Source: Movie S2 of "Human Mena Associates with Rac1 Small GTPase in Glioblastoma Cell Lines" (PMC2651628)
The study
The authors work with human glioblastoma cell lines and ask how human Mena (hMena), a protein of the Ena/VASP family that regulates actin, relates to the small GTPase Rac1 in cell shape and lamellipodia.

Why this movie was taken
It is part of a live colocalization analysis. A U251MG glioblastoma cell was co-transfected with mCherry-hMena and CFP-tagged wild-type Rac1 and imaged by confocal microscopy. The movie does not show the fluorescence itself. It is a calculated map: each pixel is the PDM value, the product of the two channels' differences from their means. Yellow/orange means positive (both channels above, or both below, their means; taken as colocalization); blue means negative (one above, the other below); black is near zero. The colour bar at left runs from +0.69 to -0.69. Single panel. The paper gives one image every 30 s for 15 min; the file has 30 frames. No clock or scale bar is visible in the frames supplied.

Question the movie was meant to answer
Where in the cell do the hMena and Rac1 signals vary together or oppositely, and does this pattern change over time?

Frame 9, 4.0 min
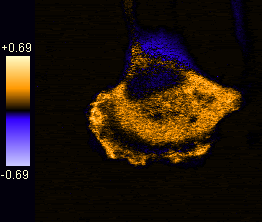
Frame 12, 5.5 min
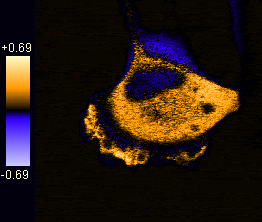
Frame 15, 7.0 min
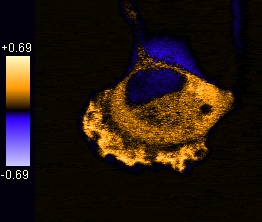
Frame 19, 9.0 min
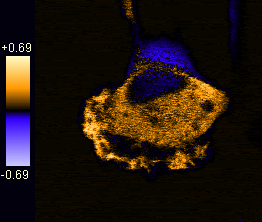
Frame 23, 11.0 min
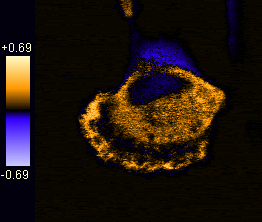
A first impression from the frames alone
Faint Rac1-bearing, hMena-poor membrane may extend before the joint ruffle forms at the same place. Seen: a weakly negative veil lies outside the positive rim at the flank's rear corner at about 3.5, 8.5 and 10.5 min, wider than the thin negative halo around the rest of the cell. Within about 30 s, joint hMena-Rac1 signal appears in or next to that area (4.0, 9.0, 11.0 min). The notes treated such fringes mainly as flat membrane left ahead of a ruffle. Inference: a thin Rac1-containing sheet may extend first and hMena arrive later, when filaments elongate or the sheet lifts into a ruffle. Three loose coincidences do not prove an order, and a sheet too thin to lift hMena above its mean would look the same.

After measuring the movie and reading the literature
Brief Rac1-bearing veils; hMena order unproven
In one cell, thin sheets carrying Rac1 but little hMena briefly poke out beyond the ruffles; none of the three cited sheets had largely filled with hMena 30 seconds later, and a small average lead of Rac1's edge over hMena's could come from the two colours being scanned a few seconds apart.

The deciding tests, simultaneous imaging, a membrane marker, swapped fluorophores and a second cell, are not available. This is therefore a result about one cell, and it cannot settle cause or order.

The reader asked whether a thin Rac1-carrying, hMena-poor sheet goes out first and hMena follows. Movie S1 holds the raw channels of the same cell; PDM recomputed from it reproduces Movie S2 at r=0.985-0.991.

The sheets are there. At 3 of 3 cited times, Rac1-positive patches with little hMena project beyond the ruffle. In the outer rim 92% of negative pixels are Rac1-high and hMena-low, and at matched Rac1 they hold less than half the hMena of narrow edges. That comparison is partly selected, and the red channel is clipped, so thickness and threshold may contribute. Veils are as frequent along the front as on the flank.

The cited 30 s filling is not there. One frame later 11%, 18% and 1% of the footprints were hMena-positive, and Rac1 had fallen in 3 of 3. Two stayed unfilled to 90 s; frame 18 filled partly, as did a fourth sheet in frame 9. Of 58 events 48 lasted one frame. Of 60, a ruffle occupied the midpoint in 15 before and 18 after; 26 ended mainly by Rac1 retreat and 19 by hMena advance. General retraction is not shown either.

Some measurements favour the reader. Rac1's edge leads hMena's, more than Rac1's own thickening predicts in 4 of 4 matched comparisons. Veil width leads hMena-edge advance, and veil positions become hMena-positive more often later than earlier, though net advance pushes that the same way. The lead weakens at high thresholds and is not significant in fixed-depth intensities.

Its size equals a 3-6 s delay, and simulated scan delays of 4-6 s reproduce it. The Methods passages give separate lasers and filters without the timing between them. Yet ruffle interiors suggest only about 1 s, and the apparent delay differs between advance and retreat, so a scan offset is sufficient but unproven.

Figure 1 and the text report broad Rac1, hMena at the edge and oscillating PDM, without veils or a lag. The nearest paper opened found VASP rising from protrusion onset in PtK1 cells, without Rac1. What is left as new is small: brief Rac1-bearing, hMena-poor veils in one cell, with their order relative to hMena unresolved.

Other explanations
1. Sequential scan offset (hMena imaged seconds before Rac1). FOR: 3-6 s size; hMena outside Rac1 by 0.2-0.5 px on retreat; separate lasers/filters, track timing not given in the passages read. AGAINST: ruffle-interior asymmetry only 0.043 (p=0.29), where an added 3 s gives 0.156, suggesting about 1 s; slope is not uniform, -6.2 to 3.2 s in advance and 1.8 to 7.4 s in retreat; a true hMena lag would also flip sign on retreat; it cannot make a 9-14 px veil. Main cause of the lead: 45%.

2. Thickness/threshold. FOR: Rac1's thin edge leads its own thick edge (asymmetry up to 0.26); red is clipped. AGAINST: less hMena at matched Rac1, partly by selection; hMena lag exceeds matched Rac1. 60% contributes, 25% whole story of the veils.

3. Blur/misregistration. AGAINST: shift 0.58 px; lead persists unregistered or with either channel blurred. FOR: Rac1 also extends beyond hMena at the side projection tip, so some halo is general. 5% for wide veils.

4. hMena recruited later. FOR: a check excess; veil-width lead; frames 9 and 18 fill at 60-90 s; midpoint positivity rises later. AGAINST: 0 of 3 cited sites filled at 30 s; 15 versus 18 of 60 before/after; fixed-depth intensities show no significant lead (p=0.08-0.28). The right/rear control shows no lead (p=0.26-0.89) but moves half as much, so it separates nothing. 18%.

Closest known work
Nearest opened: PMC5923236 (passages). PtK1 cells, 5 s/frame: VASP rises from protrusion onset and keeps rising in accelerating protrusions, Arp3 starts about 50 s before onset. Same: Ena/VASP timing relative to edge advance. Different: VASP, no Rac1, no Ena/VASP-poor sheet described in the passages read. What is left as new: only the description, in one cell, of brief Rac1-bearing hMena-poor veils and a 3-6 s apparent edge lead.

PMC2651628 (source, opened): broad Rac1 versus edge hMena; PDM oscillation; no veil or order.
PMC8942371 (passages opened): Rac1-GTP timing around protrusion and retraction; activity, no Mena.
PMC2946563 (passages opened): Lpd/Abl recruit Mena and EVL to the leading edge; no Rac1-then-Mena order in the passages read.
PMC3984138 (abstract passage only): non-simultaneous two-channel imaging disturbs colocalization of moving objects; the scan-offset rival.
PMC4766498, PMC7239657, PMC4165403: not opened, search abstracts only.

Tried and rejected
- My first title said veils mostly retract: withdrawn, since 26 of 60 (43%) ended mainly that way.
- Lead in edge-tracked intensities at fixed depths 0-5, 3-10, 0-12 px: p=0.08, 0.28, 0.22; an added 0.1-frame delay at 3-10 px is detected (p=0.0001).
- A check's central-velocity slopes and rows matched at Rac1 thresholds 100-116 discarded (invalid matches); redone in a check.
- p values come from block sign-flips within one cell, several thresholds, no multiplicity correction: descriptive only.
- Vacuole registration too noisy. No duplicate frames; modest bleaching (red 30.8 to 26.6, green 40.7 to 37.2).
- Not run: drift-matched control for later filling, and scoring of joint signal next to, rather than inside, the veils.

